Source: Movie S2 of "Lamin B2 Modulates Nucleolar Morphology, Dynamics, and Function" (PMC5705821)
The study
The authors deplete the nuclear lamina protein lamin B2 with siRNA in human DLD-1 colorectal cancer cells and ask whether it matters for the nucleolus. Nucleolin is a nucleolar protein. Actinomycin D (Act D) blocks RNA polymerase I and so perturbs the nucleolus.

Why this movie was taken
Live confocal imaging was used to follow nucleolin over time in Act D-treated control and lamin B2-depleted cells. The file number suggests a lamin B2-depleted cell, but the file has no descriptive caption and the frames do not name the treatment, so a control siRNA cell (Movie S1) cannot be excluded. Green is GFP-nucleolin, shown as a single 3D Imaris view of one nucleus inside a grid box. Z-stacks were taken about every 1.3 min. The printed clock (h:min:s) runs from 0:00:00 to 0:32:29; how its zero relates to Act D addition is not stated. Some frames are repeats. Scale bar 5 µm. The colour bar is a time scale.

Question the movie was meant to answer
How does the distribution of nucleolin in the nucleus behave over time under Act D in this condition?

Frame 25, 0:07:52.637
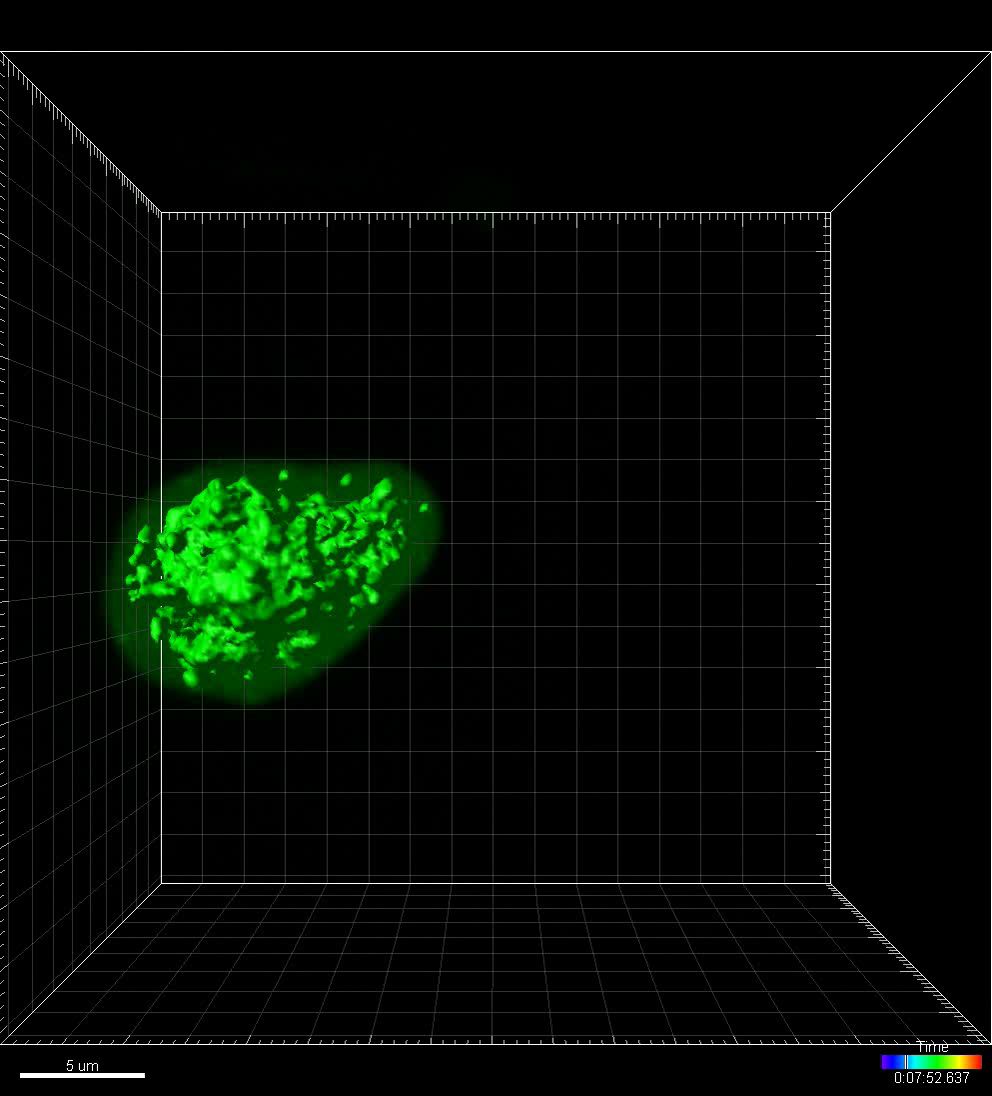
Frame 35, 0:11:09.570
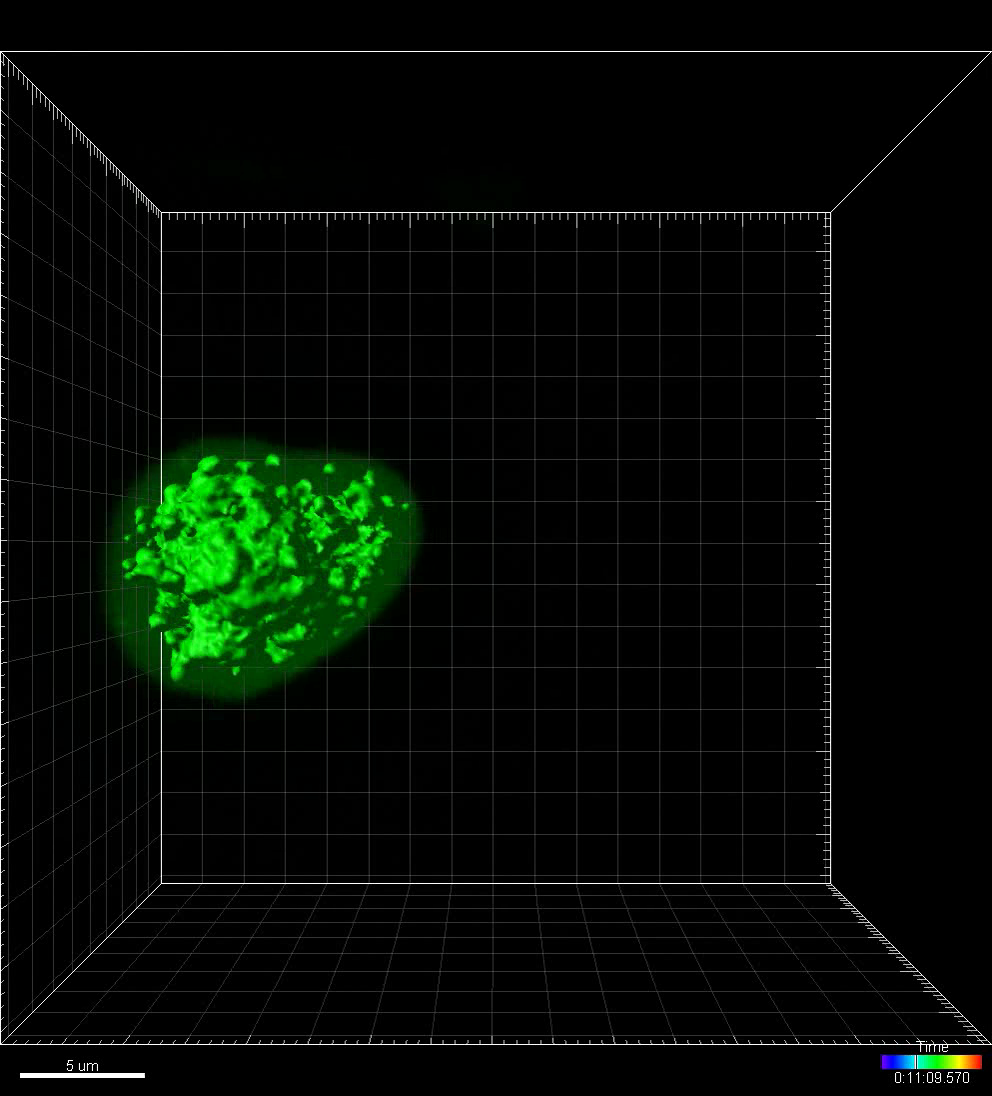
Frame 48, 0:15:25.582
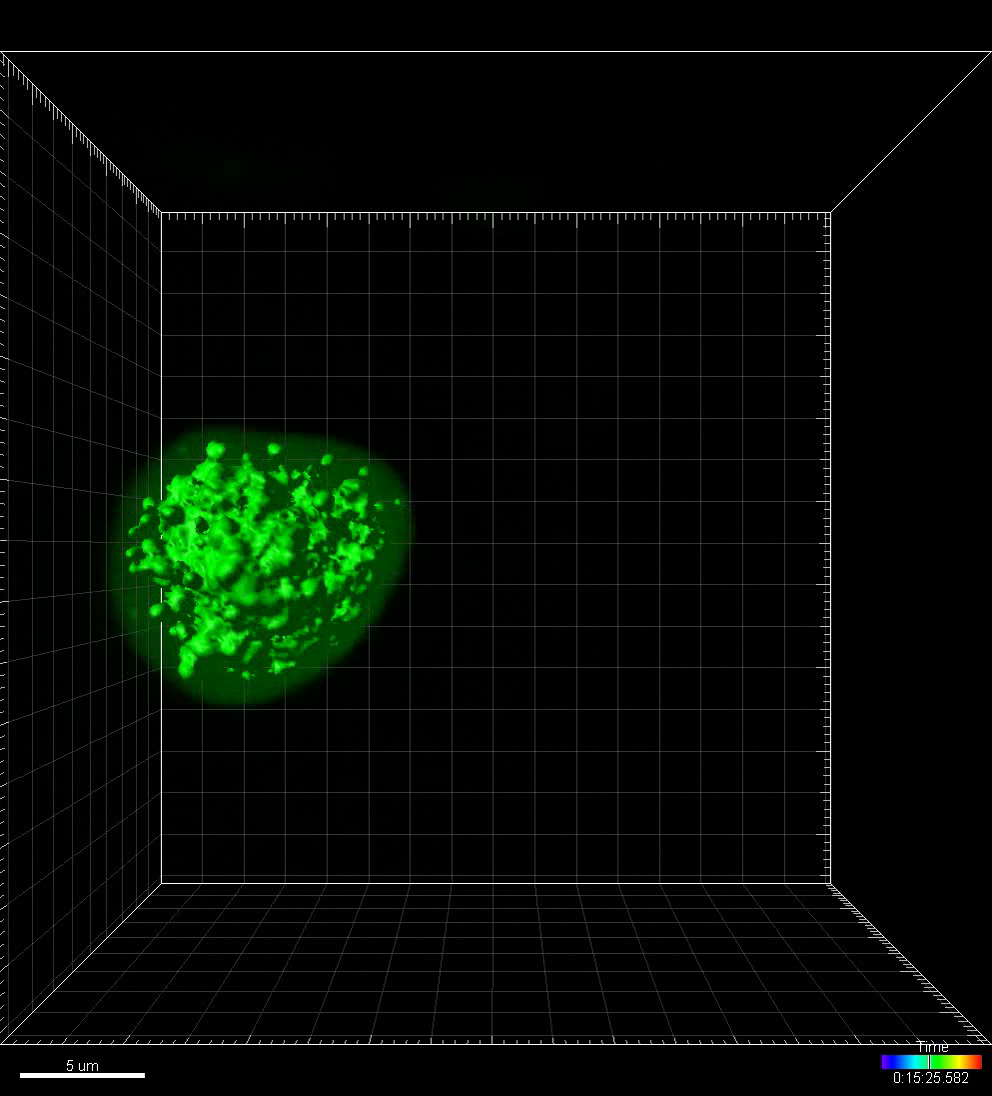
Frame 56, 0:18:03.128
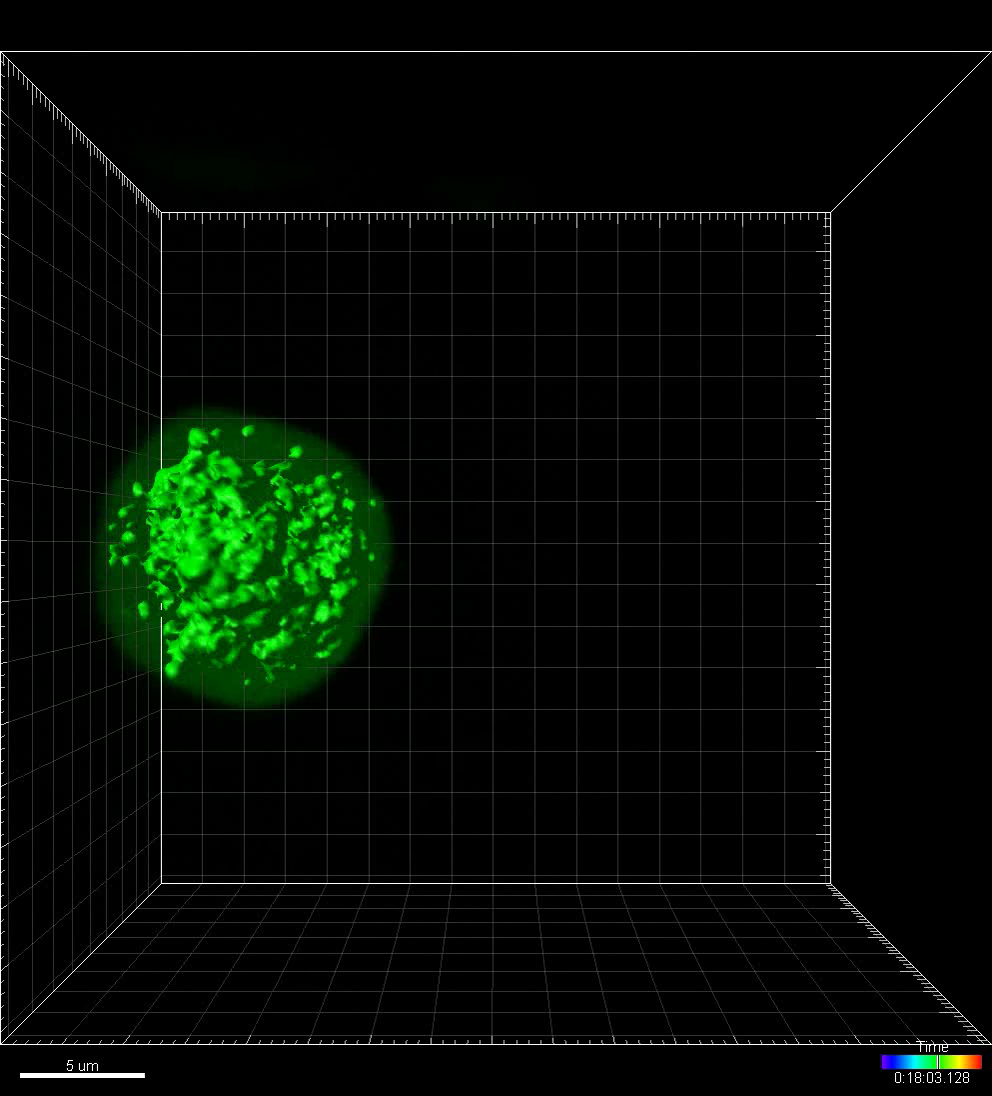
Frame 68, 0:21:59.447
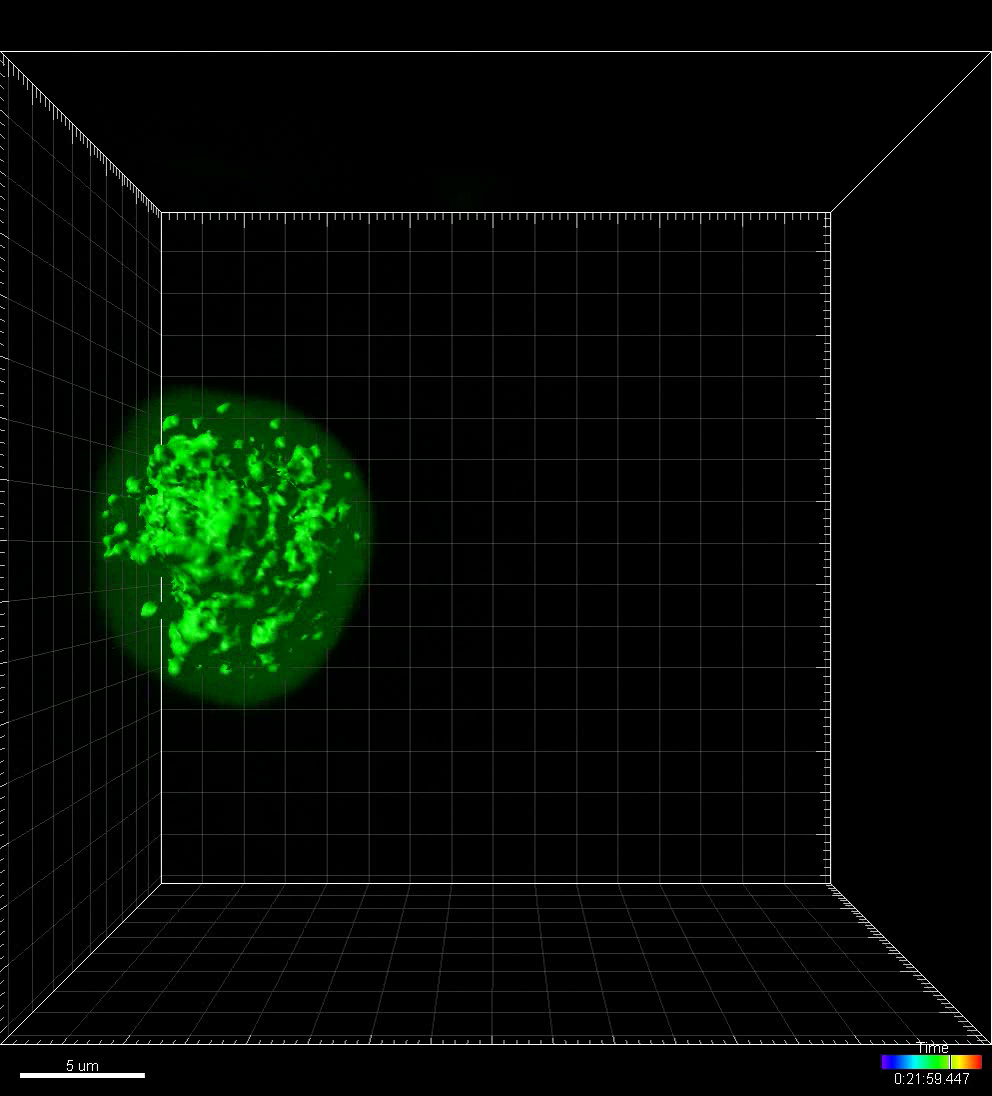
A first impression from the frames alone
A row of marginal nucleolin dots follows the envelope while the central mass lags behind. Seen: a few small separate dots along the upper margin stay recognisable through many distinct states. They keep their order and a similar distance from the nuclear edge, while neighbouring fragments join and vanish. As the upper margin advances, an almost body-free band opens between the dots and the top of the large mass (clear from about frame 74). The notes measured 1.2–1.5 µm of movement for the dots, about 0.6 µm for the top of the mass and about 0.3 µm for the lower clump tip. Inference: the nucleus may hold two mechanical classes of nucleolin body, one coupled to peripheral chromatin or lamina and one to an internal ribosomal-gene core. Persistent peripheral coupling would matter especially if lamin B2 is depleted. Simple affine stretch could give the same gradient.

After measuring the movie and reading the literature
Rim nucleolin dots mostly follow whole-nucleus stretch
In one drug-treated nucleus, small nucleolin dots keep a nearly fixed short distance from the nuclear edge while it changes shape; most of their movement is predicted from bodies deeper inside, so a separate envelope-tied class of bodies is not shown, although a weak, gradual pull from the edge cannot be excluded.

Actinomycin D breaks nucleoli into nucleolin-rich bodies. The first reader saw small bodies hugging the upper nuclear edge while the main mass fell behind, and asked whether two mechanical classes exist.

What cannot be tested comes first: there is no envelope, chromatin or ribosomal-DNA marker, only one rendered view, and the control nucleus has too few rim bodies to measure coupling (25 observations). Attachment and any lamin B2 effect remain untested.

The row is real in this one nucleus. Two dots can be followed through all 21 distinct time points, 0.43-0.91 µm from the edge, while moving almost 5 µm. They are truly peripheral, since projected edge distance is an upper bound. The contrast with the mass is weaker. The lower tip used as a slow reference is itself marginal; the top of the mass jumps when a margin dot detaches; and the empty band opens below one of the two dots only.

The nucleus turns from an oblique to an upright ellipse and its projected area rises about 15%. An affine field fitted only to deep bodies predicts both dots: 0.1-0.2 µm error over frames 25-91, 0.56 µm at worst in another window. Rim bodies as a group depart from that field no more than interior bodies do. A first analysis suggesting strong coupling was mostly shared fitting error. With independent fits, coupling is moderate at the rim, fades smoothly inward, and disappears under a quadratic field, where a planted tether was recovered.

Two measurements go the other way. In this nucleus rim bodies hold their edge distance better than affine stretch predicts, in 46 of 58 eight-step chains (overlapping, not independent); in the second lamin B2 movie it is 27 of 55. That second movie instead keeps a small rim slope under the quadratic field, about 40% of a planted full tether, possibly helped by templates that include the edge. The two tests therefore disagree between the two nuclei, and neither shows two classes.

A control nucleus also keeps one isolated top dot at 1.5-1.65 µm for a long time, so persistence is not peculiar to lamin B2 loss.

The paper counts aggregates and bleaches them; motion relative to the envelope was not found. That nuclear deformation overlays the motion of nuclear bodies is established (PMC535927).

Verdict: the dots are correctly described, most of their motion is bulk strain, and a separate tethered class is not supported. A weak graded rim coupling stays open.

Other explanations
1. Two mechanical classes, rim bodies tethered and an internal core (about 10%). For: the 46 of 58 edge-distance result and tight distance of A; sm3 residual slope. Against: 27 of 55 in sm3; graded, not stepwise, coupling in main and sm3; no quadratic residual in main where a planted tether was recovered; the 'core' reference D is itself marginal.

2. Weak graded coupling to local envelope movement over the outer 1-2 µm, without classes. This is the non-affine part of the best explanation; its cause (lamina tether, plain elastic continuity or steric exclusion from a thin rim) is untested.

3. Tilt or z-flattening of the nucleus. For: area grows about 15% and there is only one rendered view. It would also give a near-affine projected field. Not excluded.

4. Visibility. Rim bodies are less crowded and link better (NCC>0.7 in 94% within 0.9 µm, 70% beyond 2.2 µm), so 'only the dots persist' is partly selection. Rim templates (half-width 0.45 µm) can contain the edge and bias checks towards coupling; a check avoids this.

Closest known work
Nearest opened: PMC535927 (passages). It tracks nuclear bodies in moving, shape-changing nuclei and states that translation, rotation, affine change and local deformation overlay true particle movement and must be removed. Same: the confound that explains most of this finding. Differs: vimentin bodies and beads. Left as new: only that Act D nucleolin bodies in DLD-1 nuclei behave this way, with a possible weak rim term.

PMC11574006 (opened, passages): nuclear deformation in confined migration deforms chromatin and makes embedded nucleoli and speckles fuse or divide. Same: bodies respond to the chromatin field. Differs: strong constriction, no rim dots.

PMC4560783 (opened, passages): genome-locus dynamics with and without lamin A, after drift and rotation removal. Differs: loci, lamin A, no strain removal in the passage read.

PMC10958841 (not opened, abstract opening): loss of lamins B1 and B2 promotes chromatin mobility. PMC10786458 (not opened): strain maps inside nuclei.

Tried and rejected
- Regression of dot on envelope residual with a shared affine fit: slope 0.93, r 0.89. Rejected: the same fitting error is on both axes. Replaced by split-half fits with planted null and tether.
- My earlier wording 'within about 0.3 µm' was too strong: the worst window is 0.56 µm. 'No evidence' for rim coupling was also too strong after a check.
- Threshold 'mass top' as a tracked point: not material.
- Band as a general feature: 1 of 2 dots.
- Control sm1 coupling: slopes near 0 but steps are sub-pixel and only 25 rim observations; not used.
- First run of the chain test gave no output; rerun as a check.
- Dot C is less securely identified in early frames (paired dots). Chains in a check overlap in time and are not independent.

